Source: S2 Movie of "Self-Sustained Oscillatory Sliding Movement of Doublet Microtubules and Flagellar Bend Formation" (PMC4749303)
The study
The author strips bull sperm of their plasma membrane and midpiece mitochondrial sheath with Triton X-100 and dithiothreitol, adds ATP, and films the flagella to relate sliding between doublet microtubules to flagellar bending. Earlier work with these models showed that fibers made of doublet microtubules bound to outer dense fibers can slide out of the flagellum and form loops at the midpiece.

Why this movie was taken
It follows one bull sperm model with an extruded fiber forming a loop. It is a single phase-contrast view (100x objective) with no fluorescent marker or stain; contrast comes from the sperm itself. The reactivation solution contains ATP; the matching figure appears to be Fig 2A, where free calcium was 10^-9 M. The camera recorded 60 images per second, but the time between frames of this file is not stated. No clock or scale bar is visible in the frames shown.

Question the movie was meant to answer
How, if at all, do the extruded fiber and the rest of the flagellum change over time in the presence of ATP?

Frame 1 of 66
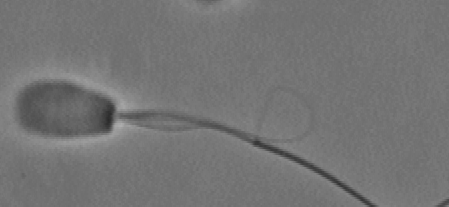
This demembranated bull sperm keeps its head and axoneme but has lost the plasma membrane and the mitochondrial sheath that normally binds the midpiece. In an intact flagellum, nine doublet microtubules surround a central pair, and each doublet is coupled to an outer dense fiber anchored at the neck. Dynein arms on one doublet use ATP to walk along its neighbour; the neck anchorage and interdoublet links turn that sliding into bending. With the sheath gone, a doublet-dense fiber unit can slide far enough to buckle outward, so the experiment asks what such a fiber and the remaining flagellum do while ATP is present.

Extrusion has already happened here. A thin fiber bows out as a nearly closed loop, meeting the flagellum beside a dark spot that is probably the annulus, where midpiece meets principal piece. Nearer the head, the midpiece fibers have separated into at least two strands that rejoin distally, as expected without their wrapping. Beyond the junction the principal piece stays a single dark, gently curved rod, probably held together by its fibrous sheath. The loop's faintness suggests one or very few fibers, though it may also lie partly out of focus. One frame cannot show whether dynein is still driving movement.

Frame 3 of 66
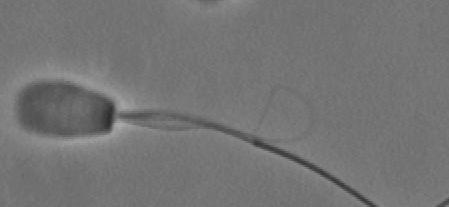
The extruded fiber is changing shape slightly while the rest of the flagellum holds still. Over these frames, the loop's headward limb goes from faintly bowed to straight, and curvature gathers into a sharper corner where that limb meets the top of the loop. The limb's foot creeps headward, while the far limb and its attachment beside the presumed annulus barely move. The loop's length does not measurably change, so the fiber is redistributing its bend without clearly feeding more length out of the flagellum.

If dynein is responsible, either the loop contains at least two doublets that slide on each other, or sliding at the loop's base is pushing the limb. Elastic relaxation, thermal motion or a tilt of the loop out of the focal plane could also produce so small a change. Repetition or travel of the corner along the fiber would favour active bending.

The separated midpiece strands and the principal piece keep their curvature, so this change is not simply the loop being carried by a flagellar beat.

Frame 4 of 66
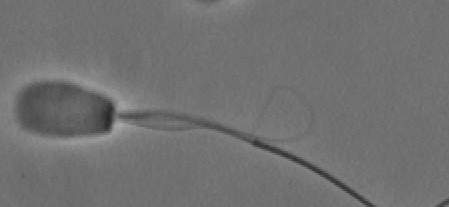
The extruded fiber is slowly tilting at its headward limb instead of making a distinct stroke. The limb leans a few degrees further tailward, and its foot creeps headward along the midpiece, continuing the small change already under way. The corner at the top of the arc looks a little softer and the limb very slightly more bowed, but this difference is no larger than the fiber's jitter between frames. It is also seen in a single, fainter frame, so it should not be read as a reversal of bending.

The far side of the loop and its attachment beside the presumed annulus stay put, and the loop keeps its size within error. A slow shift of the limb's foot could reflect sliding of the fiber along its neighbours near the attachment, or passive drift of a slender elastic fiber.

The separated midpiece strands and principal piece again hold their curvature. The flagellum as a whole is therefore not beating over this interval, and the fiber's movement is local.

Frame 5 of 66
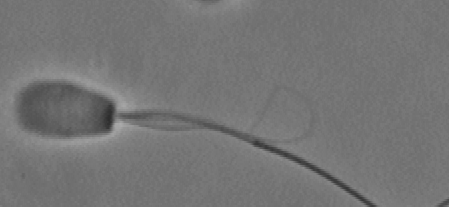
The extruded fiber keeps tilting in one direction. Its headward limb leans further tailward while its foot moves headward along the midpiece, so the limb swings about its upper end instead of flexing back and forth. The limb is straight, or curved very slightly inward toward the loop, and meets the top in a definite corner. The faint bow of the previous frame has gone, but that difference lies within the jitter between frames, so it is weak evidence of a cycle.

A foot that travels steadily headward would be expected if the fiber is being pushed out near its attachment beside the presumed annulus, which would shove the base of the loop toward the head. Dynein sliding is a plausible source. So far the loop has gained almost no measurable length, so slow passive drift or rotation of the loop remains possible.

The head, separated midpiece strands and principal piece hold essentially still, so a beat of the whole flagellum is not driving the fiber.

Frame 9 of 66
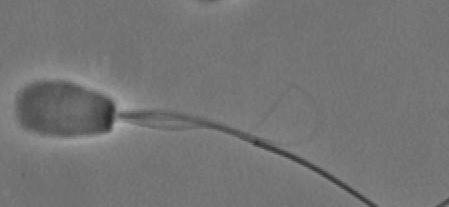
The extruded fiber is leaning away from the head and beginning to lengthen. The headward limb stays nearly straight throughout. Its lower end first shifts further headward along the midpiece, then the limb, apex and far side all move tailward, mostly in one step midway through the interval. Traced around its outline, the loop is now several percent longer than at frame 5, so the fiber is probably sliding out of the flagellum as well as being displaced.

The order suggests that the base is pushed headward until the loop tips over tailward and a little of the load is released. Dynein sliding near the base could feed the fiber out this way. Thermal or fluid-driven swaying could tip the loop too, but would not lengthen it. The far limb grows fainter, so part of the loop is probably leaving the focal plane, and some of the apparent change may be tilt or rotation.

The midpiece strands and principal piece stay still, so the movement remains confined to the fiber.

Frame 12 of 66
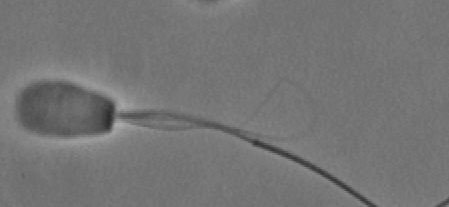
The extruded fiber has reversed its tailward lean and moves back toward the head over successive frames while it keeps lengthening. Its apex, far side and headward limb all shift headward, the apex rises away from the flagellum, and the limb's foot travels further headward along the midpiece. The outline of the loop grows by another several percent. The fiber is therefore being fed out while the whole loop is carried headward.

The base itself is changing. The far limb has lifted clear of the principal piece and now runs back past the presumed annulus to join the midpiece on its headward side. My earlier placement of a fixed attachment beside the annulus therefore looks too simple. The fiber may be sliding along, or peeling from, neighbouring doublets there; a rotating loop could look similar.

A slow gain in length with the loop swaying one way and then the other fits dynein-driven sliding at the base of a flexible fiber. Tilt could account for part of the gain, and the swaying alone could be passive. The midpiece strands and principal piece still do not beat.

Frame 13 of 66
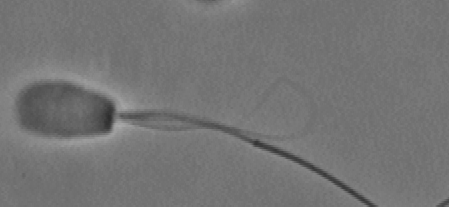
The extruded fiber has paused its headward swing. Its apex and far side stay close to where they were, and the far limb still runs back past the presumed annulus to the midpiece. The clearest change is in the headward limb, whose upper part remains visible while its lower part fades before reaching the flagellum. That stretch has probably tilted out of the focal plane, so the fiber may be bending in three dimensions. A break or a free end there would look similar, and one frame cannot separate these; the limb's reappearance along the same path would favor tilt.

With little displacement and no clear gain in loop size, this step gives no new evidence of dynein-driven extrusion, and it neither confirms nor excludes the slower back-and-forth movement. The head, separated midpiece strands and principal piece remain essentially still, so the main flagellum is still not beating.

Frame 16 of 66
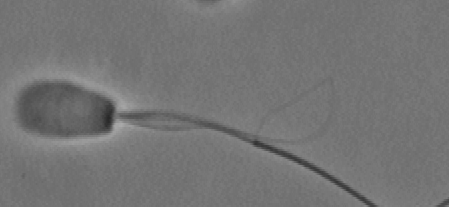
The extruded fiber has swung tailward again after pushing its base far toward the head. Its headward limb reappears as a continuous line, so the limb that faded at frame 13 was probably out of focus and a break is now unlikely. First the fiber forms a sharp corner well headward of the presumed annulus and doubles back from there to reach the flagellum near it. In the last step the corner, limb and apex all jump tailward together, the largest displacement so far.

The fiber now carries two bends, one just above its base and a sharper one at the apex, both turning the same way. They keep roughly the same spacing as they move, so this looks more like a swing from the base than a wave travelling outward. The loop is also longer than at frame 13. Fiber fed out near the annulus would press the basal corner headward until the loop tips over; dynein sliding is the likely source, though drag, elasticity and rotation would shape the movement.

The midpiece strands and principal piece remain still, so the fiber moves without a beat of the main flagellum.

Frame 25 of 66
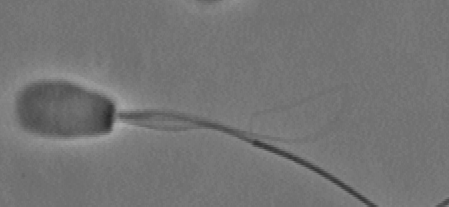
The extruded fiber completes another headward-then-tailward swing while it goes on lengthening. After a slight further tailward drift, the bend in the headward limb close to the midpiece flattens. The limb stays nearly straight, with at most a faint opposite curve, while the apex moves slowly back headward. The fiber then swings tailward again, mostly in the last step, and a sharp bend forms just above its base.

Basal bending has now accompanied two tailward swings, and each time the fiber ended up longer. That favors repeated sliding near the attachment that feeds fiber into the loop, probably by dynein, with elasticity letting the base straighten between pushes. Passive flexing would be less likely to repeat this pairing or to lengthen the loop. The basal bend and apex, both turning the same way, are farther apart than at frame 16, as expected if the stretch of fiber between them has grown, although tilt may contribute.

The midpiece strands and principal piece remain still.

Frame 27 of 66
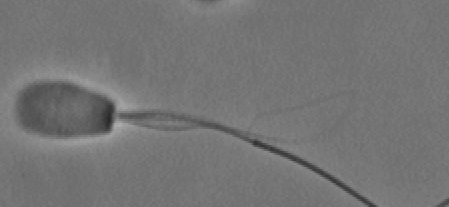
The extruded fiber is finishing its tailward swing while the bend near its base begins to relax. The apex moves a little farther tailward and closer to the principal piece over both steps. The short segment next to the midpiece, almost upright at frame 25, now leans tailward, so the basal corner opens into a gentler bend. After the previous tailward swing, too, a slight further drift preceded flattening of this bend, so the order of events is beginning to repeat.

This fits basal sliding that has peaked and is easing, with elasticity probably unbending the base, though passive recoil alone could do the same. The basal bend and apex shift together with similar spacing, so there is no clear wave travelling outward. The apical corner also tightens as the far limb straightens and fades, probably partly through tilt out of focus, so extrusion cannot be judged here.

The midpiece strands and principal piece still do not beat.

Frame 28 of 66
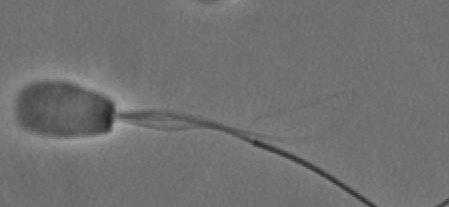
The extruded fiber has stopped swinging tailward, and the bend near its base keeps relaxing. The short segment next to the midpiece leans further tailward while its foot stays at nearly the same place, so the basal corner opens into a smoother curve. The apex hardly moves, so unbending at the base is not yet carrying the whole loop back toward the head. This matches the order after the earlier tailward swing, when the basal bend flattened before the slow return. It fits sliding force easing near the attachment while elasticity unbends the fiber, though passive recoil remains possible.

The far limb is visible again as a rounded arc leading back along the flagellum to the midpiece. The straightening and tight apex I described at frame 27 were therefore probably due in part to tilt out of focus. Loop size shows no clear gain, and the midpiece strands and principal piece remain still.

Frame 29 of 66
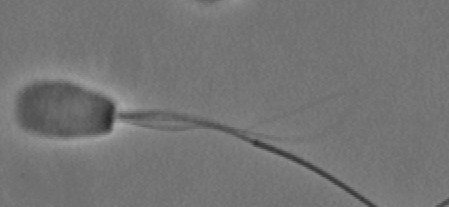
The extruded fiber has finished unbending at its base. Its headward limb, still gently curved beside the midpiece a frame ago, now runs almost straight from near the flagellum to the upper end of the loop. As after the earlier tailward swing, the basal bend has flattened before any clear return of the limb toward the head, so this part of the sequence has now repeated. Repeated basal bending and straightening fits sliding force near the attachment that rises and falls, probably from dynein, with elasticity straightening the fiber as the force drops. Elastic recoil alone could account for this single step.

The apex and far side have nearly vanished, while a short stretch of the far limb still leads back to the midpiece. The outer loop has probably tilted out of focus, so neither its position nor its length can be judged. The midpiece strands and principal piece remain essentially still.

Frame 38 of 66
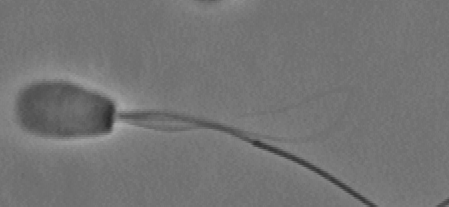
The extruded fiber has lengthened further, and the middle of its headward limb now curves the opposite way. The limb at first stays almost straight. Its lower part then lifts away from the flagellum and shifts headward, leaving a shallow bend opposite to the apex that deepens gradually. The apex stays nearly in place while the lower end moves headward of the presumed annulus, so the limb itself has grown. In some frames its lower end turns sharply back toward the flagellum, so a tight bend in the original sense probably remains at the base.

The fiber is thus S-shaped: a hidden basal corner, a reversed curve and the apex. Sliding near the base in the opposite sense could make the reversed curve. A simpler possibility is that sliding still pushes fiber out near the annulus, and the longer limb buckles between base and apex; no change of dynein direction is then needed. Rotation could contribute, since the lowest part is faint.

The apex and far limb return as a rounded arc, supporting tilt as the cause of their earlier disappearance. The midpiece strands and principal piece remain still.

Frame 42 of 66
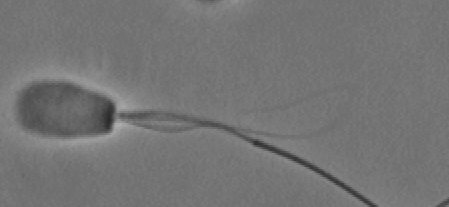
The extruded fiber reaches its greatest length in this interval, and its reversed bend stops growing and starts to ease. The lower part of its headward limb shifts slightly farther headward at first, which puts its visible end well headward of the presumed annulus. It then settles back toward the midpiece while the limb's middle stays displaced, so the limb ends as a straighter, more even slope. A bend that builds while fiber is fed out and relaxes once feeding stops fits buckling under a sliding force that has passed its peak. Opposite-sense sliding that fades would look similar, and the limb's lowest part is too faint to follow.

The far limb lifts away from the principal piece, and its split from the midpiece becomes clearer headward of the presumed annulus. The fiber may be peeling from, or sliding along, its neighbours there, although the limb has also come into better focus, so loop rotation could contribute.

The head and principal piece remain still. The lower midpiece strand begins to bow outward very slightly, so the fiber's neighbours may now share some of the load.

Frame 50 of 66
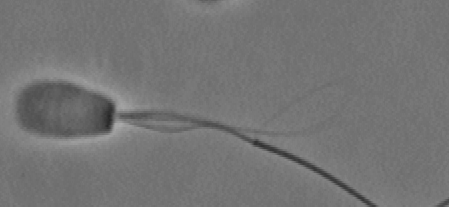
The extruded fiber has begun to slide back in, and it loses its reversed bend as it shortens. The lower part of its headward limb moves tailward, from well headward of the presumed annulus to just above it. The limb straightens along a steeper slope, stays nearly straight for several frames, then bows in the original sense in the last step. The outline of the loop is roughly a tenth shorter than at frame 42, though a faint far side adds uncertainty.

The path of the fiber now shows at its base. The far limb leaves the midpiece headward of the presumed annulus, and the headward limb crosses it before reaching the flagellum near the annulus. The fiber is therefore a crossed loop, leaving the midpiece, turning at the apex and returning.

Pulling fiber back through the base would straighten a buckled limb, whether dynein now slides the other way or stored elastic energy drives the return. The new bow is clear but rests on one frame.

The lower midpiece strand bows outward further, while the upper strand and principal piece keep their shape. The main flagellum still does not beat, but its midpiece is not perfectly still.

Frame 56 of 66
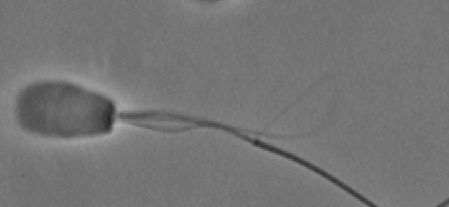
The extruded fiber goes on shortening slightly as its curvature moves from the headward limb into the far limb. The bow of frame 50 lingers for a few frames, weakens and is gone by the end, leaving the headward limb nearly straight and steeper. Its foot still crosses the far limb just above the presumed annulus. The bow therefore did not grow into a sustained return bend.

Over the same frames, the far limb sags slightly toward the principal piece and turns up more sharply, while the apex and far side move gradually headward. The loop becomes narrower and rounder, with a slightly shorter outline. Because both limbs belong to one crossed fiber, drawing length back in at either end could reshape the whole loop. Dynein sliding is a plausible source, but elastic recoil or rotation could also do this, especially as the apex is faint.

The principal piece does not beat, and the lower midpiece strand stays bowed outward more than early in the movie.

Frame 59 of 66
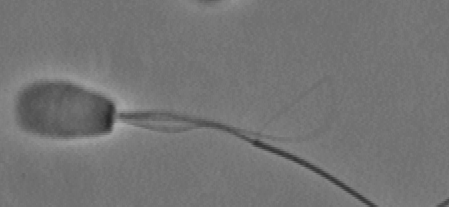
The extruded fiber has nearly paused, and its remaining curvature is gathering at two places. Its headward limb stays straight, with its upper part at almost the same slope and its foot still just above the presumed annulus. The limb now ends at the apex in a tighter corner, and the far limb sags slightly closer to the principal piece before turning up.

A straight limb between concentrated bends resembles the shape seen early in the movie, so the fiber may be returning to a configuration it has held before. Low net sliding force, or opposing dyneins in balance, could hold it there, but a stiff fiber settling passively would look the same. The headward limb also fades and recovers, so some of the corner's sharpening is probably a change of focus or tilt.

The loop shows no clear lengthening, and the midpiece strands and principal piece remain still. This interval adds no evidence of another active reversal.

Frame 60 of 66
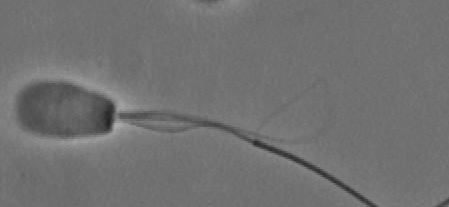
The extruded fiber has left its near-pause, and its apex starts moving headward again. The headward limb also gains a slight bow just above its base, rising steeply beside the midpiece and then leaning tailward, in the same sense as the apex. This bow is much shallower than the earlier basal bends and little larger than the small changes seen between other neighbouring frames, so it is weak evidence of a new stroke.

Unlike the earlier basal bends, it comes without a tailward swing: the apex and far side shift slightly headward and the loop narrows a little. A small push near the base could cause it, probably by dynein, but a passive fiber would also bow if its ends were brought closer together as the loop folds headward. The loop does not lengthen, so curvature is probably being redistributed, although tilt could contribute.

The principal piece and midpiece strands do not change over this step.

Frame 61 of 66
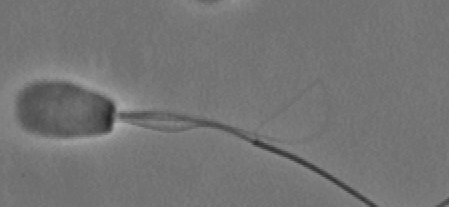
The extruded fiber has straightened again, losing the slight basal bow of the previous frame. Its headward limb, which rose steeply before leaning tailward, now runs almost straight from just above the presumed annulus to the apex, while the apex shifts slightly further headward. The bow was therefore brief and did not build into a sustained bend.

The more consistent change is the apex moving headward while the limb steepens, with the loop keeping its length for now. Sliding near the base could do this, but elastic relaxation would look the same, and so small a bow could be a thermal or fluid disturbance. The limb's lowest stretch is faint, so tilt could hide a remaining bend there.

The far side stays rounded without clear loop enlargement, and the midpiece strands and principal piece remain still.

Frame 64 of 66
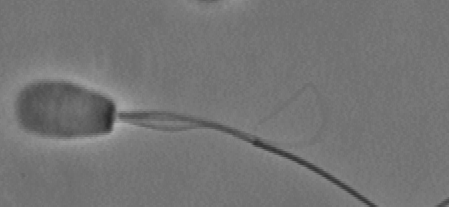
The extruded fiber is folding headward and shortening. Its apex moves headward and closer to the flagellum over these frames, while the far limb sags toward the principal piece and the loop becomes rounder. Its outline is slightly shorter than at frame 61, so fiber is probably sliding back into the flagellum.

The headward limb flexes slightly on the way. It bows a little just above the presumed annulus, straightens along a steeper slope, then lifts away from the midpiece in its lower part, which implies a hidden basal bend in the original sense. These flexes are shallow, close to the fiber's jitter between frames, so they do not establish a rhythm. Small bursts of dynein sliding or thermal flexing could cause them.

The lower midpiece strand has also relaxed back toward its early position as the loop shrinks, while the upper strand and principal piece stay still. The strand's bow and the extruded fiber may be mechanically linked, although a focus change could look similar.

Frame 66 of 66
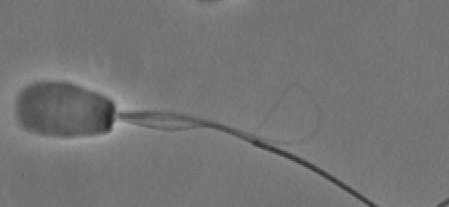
The extruded fiber ends the movie as a compact loop again. The headward limb's lower part, lifted away from the midpiece at frame 64, returns tailward to just above the presumed annulus, and the limb becomes steeper and straight. The apex shifts well headward in the first step, then holds and rounds as curvature spreads along the far side. The outline shortens again, so fiber is still being drawn in.

Across the movie, the fiber lengthens steadily until about frame 40 and then shortens, ending only slightly longer than at the start. It sways, bends near its base, and becomes S-shaped when longest, while the principal piece does not beat. Dynein sliding that pushes the fiber out, with reversed sliding or elastic recoil drawing it back, probably explains this best. A small part of the axoneme could then slide out and back without a beat of the whole flagellum. The movie shows only one such excursion and has no ATP-free comparison, so neither a sustained oscillation nor dynein's role is proved here.

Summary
In a bull sperm flagellum, dynein arms use ATP to slide each doublet along its neighbour; neck anchorage and interdoublet links convert sliding into bending. Here the mitochondrial sheath is gone, and a fiber already forms a loop at frame 1. The fiber leaves the midpiece, turns at the apex, and returns to the presumed annulus, crossing itself (seen clearly at frames 49-59).

The loop slowly lengthens until about frame 40, when its visible length is roughly 40% greater than at frame 1. It then shortens: it is about 20% longer than at the start at frame 56 and about 10% at frame 66. While lengthening, it is pushed headward at its base and tips tailward, most clearly at frames 16 and 25, with a basal bend each time. The headward limb becomes S-shaped near frames 38-40 and straightens as the loop shortens. Small flexes at the beginning and end are close to the fiber's jitter between frames. The head and principal piece stay still. Real times cannot be given because the frame interval is unstated.

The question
The movie largely answers how the fiber changes: with ATP present it lengthens gradually and then shortens, once, while the main flagellum does not beat. Sliding out and back is the best reading. Tilt could shorten the compact loops in projection, and the longest frames hide part of the base, so the size of the change is approximate. A companion movie of the same paper shows a midpiece fiber growing into a loop and returning almost flush with the flagellum, which supports sliding over rotation. One excursion does not establish a regular oscillation. Neither this movie nor its companions is presented as an ATP-free or dynein-inhibited control, so dynein as the driver remains an inference. In frayed Chlamydomonas axonemes, a pair of doublets can cyclically associate, buckle and dissociate (cited in PMC9232216), so repeated movement of so few doublets is plausible.

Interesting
1. The far limb separates from the flagellum headward of the presumed annulus (frames 12, 28, 42-59) and lies close to it again at frame 66. Interdoublet attachments may release and re-form. I am moderately sure of the separation, less of rebinding, since rotation could mimic it. Focal stacks with electron microscopy of the junction would test this.

2. The headward limb curves the opposite way when the loop is longest and straightens as it shortens. Opposing dynein sets might alternate, but a limb buckling as fiber is pushed in would look the same and needs no switch. Confidence in the shape is good, in the cause low. Tracking curvature against length at full camera rate, with and without ATP or a dynein inhibitor, would separate them.

3. The lower midpiece strand bows outward from about frame 41, most near frame 49, and is nearly back by frame 64; the shift is about a seventh of the strand spacing. The upper strand and principal piece do not follow. It is greatest after the loop has begun to shorten, so the returning fiber may load its neighbours. Confidence is moderate in the movement, low in the cause. Repeating the measurement over several slide cycles would test the link.

